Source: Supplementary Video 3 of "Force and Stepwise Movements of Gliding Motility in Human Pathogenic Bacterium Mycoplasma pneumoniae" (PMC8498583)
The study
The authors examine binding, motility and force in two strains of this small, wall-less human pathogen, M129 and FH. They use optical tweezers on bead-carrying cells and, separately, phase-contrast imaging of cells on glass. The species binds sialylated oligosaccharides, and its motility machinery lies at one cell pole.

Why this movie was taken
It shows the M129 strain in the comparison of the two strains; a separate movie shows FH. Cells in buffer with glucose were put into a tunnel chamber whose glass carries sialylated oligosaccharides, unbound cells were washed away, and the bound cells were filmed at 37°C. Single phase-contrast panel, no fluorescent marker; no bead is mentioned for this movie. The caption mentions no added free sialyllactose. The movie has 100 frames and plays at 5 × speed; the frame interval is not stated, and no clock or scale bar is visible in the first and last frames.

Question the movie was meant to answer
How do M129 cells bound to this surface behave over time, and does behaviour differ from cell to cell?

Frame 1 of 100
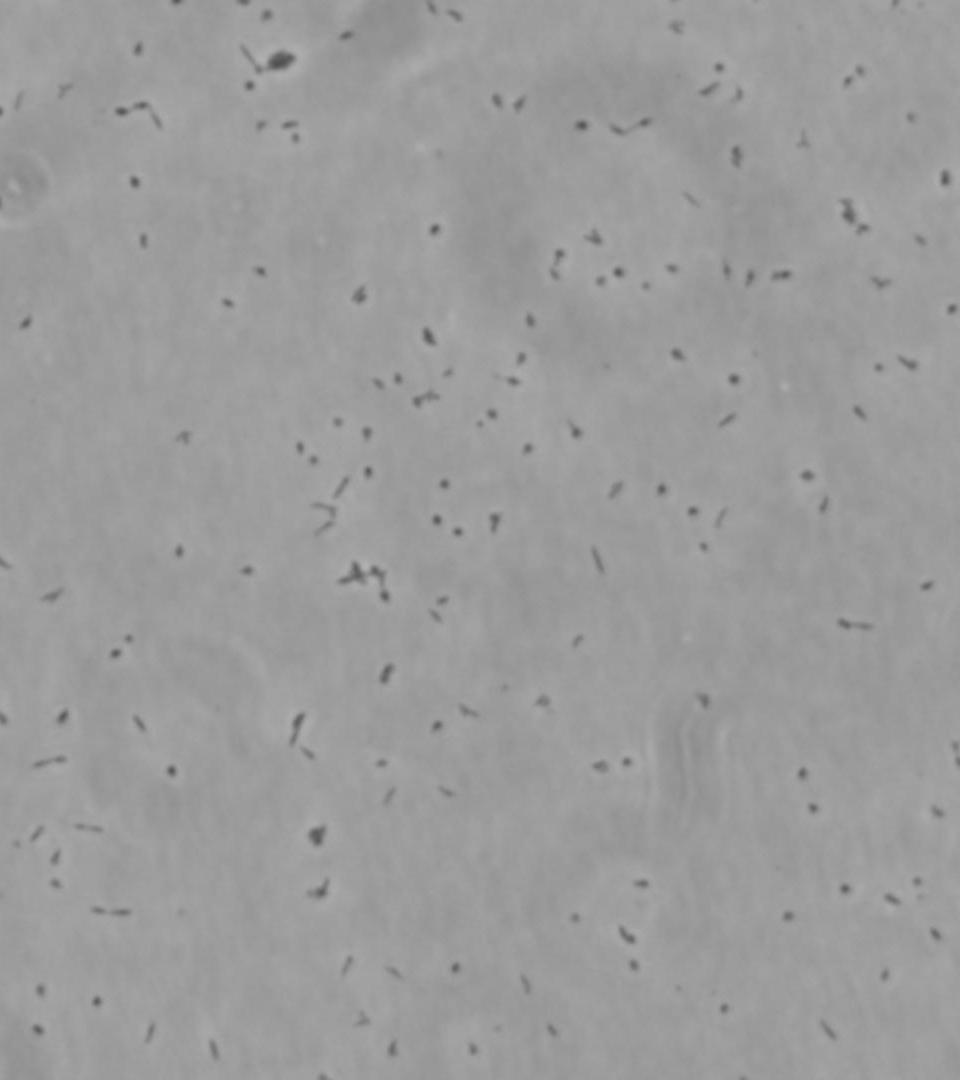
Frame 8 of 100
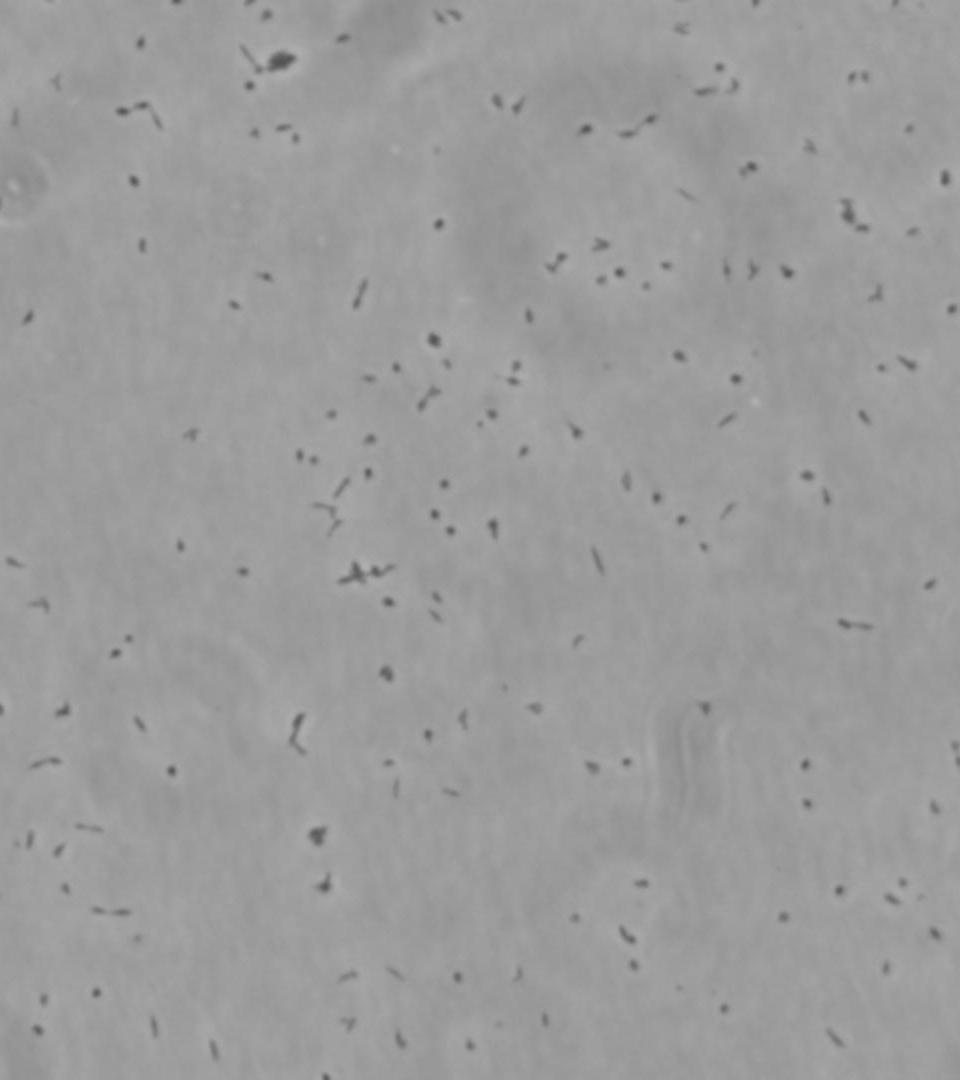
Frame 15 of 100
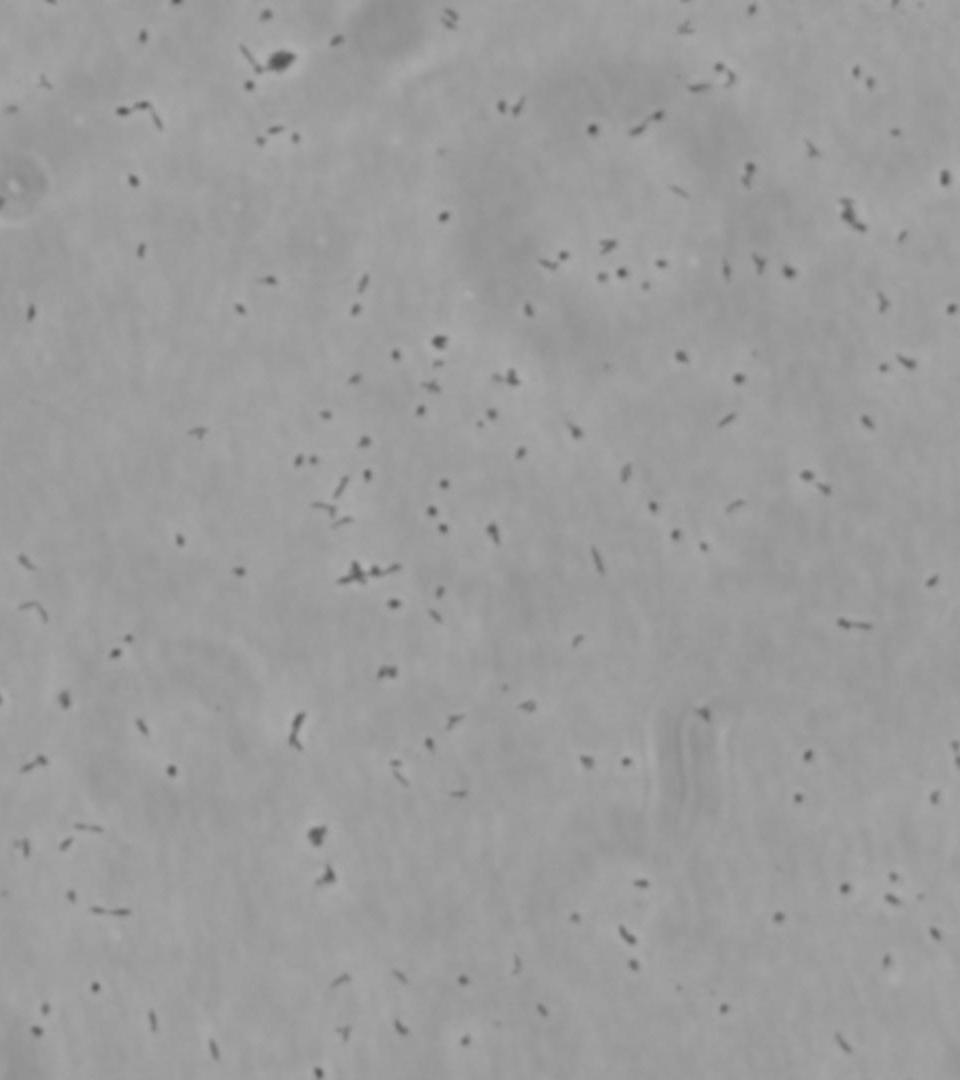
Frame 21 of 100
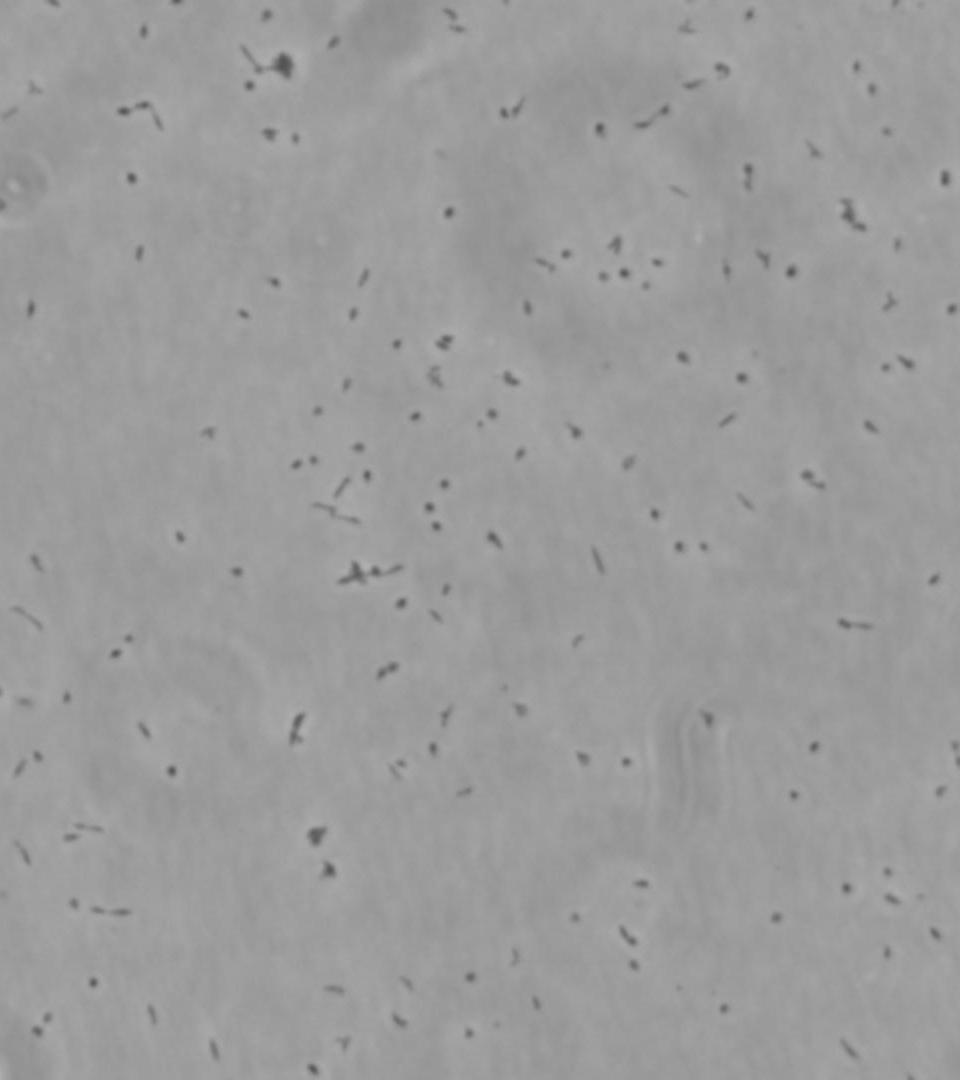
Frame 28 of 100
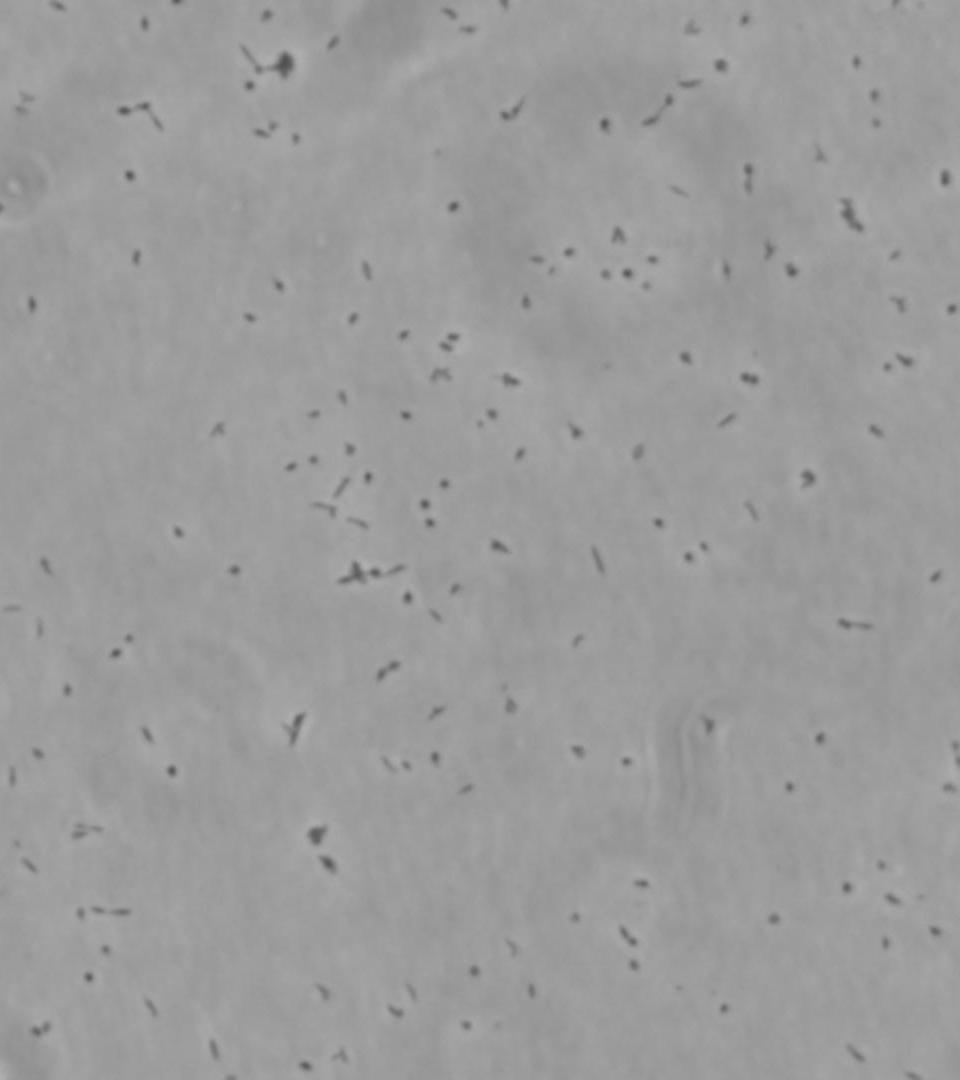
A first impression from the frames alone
Two neighbouring compact cells run same-sense closed loops nearly in phase, one of them around a stationary cell. Followed by eye through the sheets, the upper two cells of this trio each trace a loop: toward the lower left at first, then along the bottom (about frames 28-46), up the right side (about 54-68), and back leftward across the top (about 75-100). Both go counter-clockwise as displayed and take roughly the whole movie for one circuit. The middle cell's loop, roughly two rod lengths wide, encloses the small third cell, which stays fixed; the upper cell's loop is smaller. The slim rod beside them circles clockwise, so a shared local flow is unlikely. The notes followed only the rod and did not describe these loops. Matching sense and phase could mean recent sisters with the same organelle geometry and starting heading, an unseen elastic link, or coincidence. Sisterhood and linkage are inference.

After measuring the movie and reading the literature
Two neighbouring gliding mycoplasmas loop in step, probably by chance
In one film, two neighbouring Mycoplasma pneumoniae cells glide round nearly full loops in the same direction and in step, one of them around a stuck cell, but circular gliding is common in this film, no link between the two is visible, and one such well-matched pair can be explained by chance.

Mycoplasma pneumoniae pulls itself over sialylated glass with an organelle at one pole. A slightly off-axis pull would make a cell curve steadily (inference). In this M129 film many cells draw arcs and rings: 20 of 74 tracked movers turned more than 270 degrees, 12 one way and 8 the other.

The finding concerns one pair. Both cells were followed through all 100 frames without a swap. Both turn counter-clockwise as displayed, by 311 and 341 degrees, with headings about 12 degrees apart on average. One goes around a cell that does not move, while the rod beside them turns the other way. The paths are open spirals, 11-12 pixels short of closing. So the description holds, with that correction.

What the synchrony means cannot be settled here. Sisterhood needs film from before a division, and a fine tether needs better resolution; neither exists. What can be tested is chance. The pair is the best heading match of 111 same-sense looping pairs. Redealing the tracks among the same positions gives a near pair this good 2% of the time, and random headings give one among all looping pairs 9% of the time. Those figures favour something beyond chance, but the pair was chosen because it matched. Two other pairs among 1,930 match at least as closely, though they turn less.

Measurements that would be expected from a shared cause mostly fail. Neighbours as a class share neither sense nor phase. The pair's turning fluctuates together (0.65), but a near pair that well correlated arises by shuffling 6-83% of the time, depending on smoothing and window. Their speed correlation rests on the last 15 frames. Their separation changes from 31 to 53 pixels, the fixed cell is not drawn toward its visitor, and no thread is visible. Circling a stuck cell happens for 1 of 18 loopers, where random placement predicts 0.58; the close centring is rarer (P = 0.022) but was singled out afterwards.

The FH movie has only three strong turners and three near pairs, so it neither repeats nor contradicts the case.

The source paper's text does not mention circling where I searched, but its Figure 5C plots circular M129 tracks. Circular paths are described for M. gallisepticum. What is left as new is one in-step pair. I take the loops as real and ordinary, and the synchrony as most likely coincidence; its cause is untested.

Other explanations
1. Recent sisters sharing organelle geometry and starting heading (about 7%). Untestable here. For: similar size (areas 114 and 108 px) and turn rate. Against: no division filmed; separation already 38 px at frame 1; radii 19.6 v 26.5 px; similar size is also typical of movers (population median 112).
2. Mechanical link, A-B or B-to-fixed cell (about 3%). For: B's loop centre is 3 px from the fixed cell; with random placement the best of 18 loops is that well centred with P = 0.022 (chosen after seeing it). Against: A-B distance varies 31-53 px and B-fixed 18-37 px; when B is near, the fixed cell's centroid shifts 0.2 px away from B, not toward it (probably a halo effect, inference); the gap between cells is slightly bright, not dark, with no thread seen. Encirclement itself is expected: 1 of 18 loopers seen, 0.58 expected, P = 0.46. A tether below resolution is not excluded.
3. Local flow or patterned surface (about 2%). Against: the rod turns the other way, the third cell is fixed, and neighbour senses are mixed.
4. Short-range steering between the two (about 2%). Against: centres stay 31 px or more apart and near pairs show no alignment.
5. Tracking or display artefact (about 1%). Against: checks.

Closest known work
Nearest: PMC8498583 (source, opened): Fig. 5C already plots circular M129 tracks. Left as new: only the measured in-step pair, 1 pair.
PMC4207318 (opened by passage): M. gallisepticum paths 'consisted mainly of circles and bends'; other species, no pairs in the passage.
PMC8191905 (opened by passage): chose straight-moving M. pneumoniae cells by track curvature; no synchrony in the passages.
PMC2759538 and PMC4923136 (opened by passage): cite Burgos 2008, titled that deleting M. genitalium MG_217 changes gliding by altering terminal organelle curvature; that paper was not opened. PMC2759538 also describes organelle duplication and gliding during division; no matched sister paths in the passages.
PMC4669176 (opened by passage): isolated M. pneumoniae cores are straight or bent; no motion link in the passage.
PMC11984735 (word search): no match for circular, circle, curvature, trajector.
A search for synchronised pairs returned nothing on mycoplasmas; older non-open papers could not be checked.

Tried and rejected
Identity swap, drift, splicing: none found. Shared flow: the rod turns the other way. General neighbour alignment: absent. Visible tether: none; a check's control spread is inflated by cells crossing the lines. Speed coupling: 0.58 falls to 0.14 without the last 15 frames. Turn-rate coupling: 0.65 falls to 0.51 on the same cut and is not significant against shuffled near pairs, P 0.06-0.83. My first version leaned on its single-pair figures (0.8% of pairs; circular shift P 0.01), and that is withdrawn. Encirclement as a rule: 1 of 18, as expected by chance.
Against my own coincidence reading: heading-match P 0.02-0.04 for near pairs and centring P 0.022, both after selection. A check failed on an import; a check opened the FH movie.

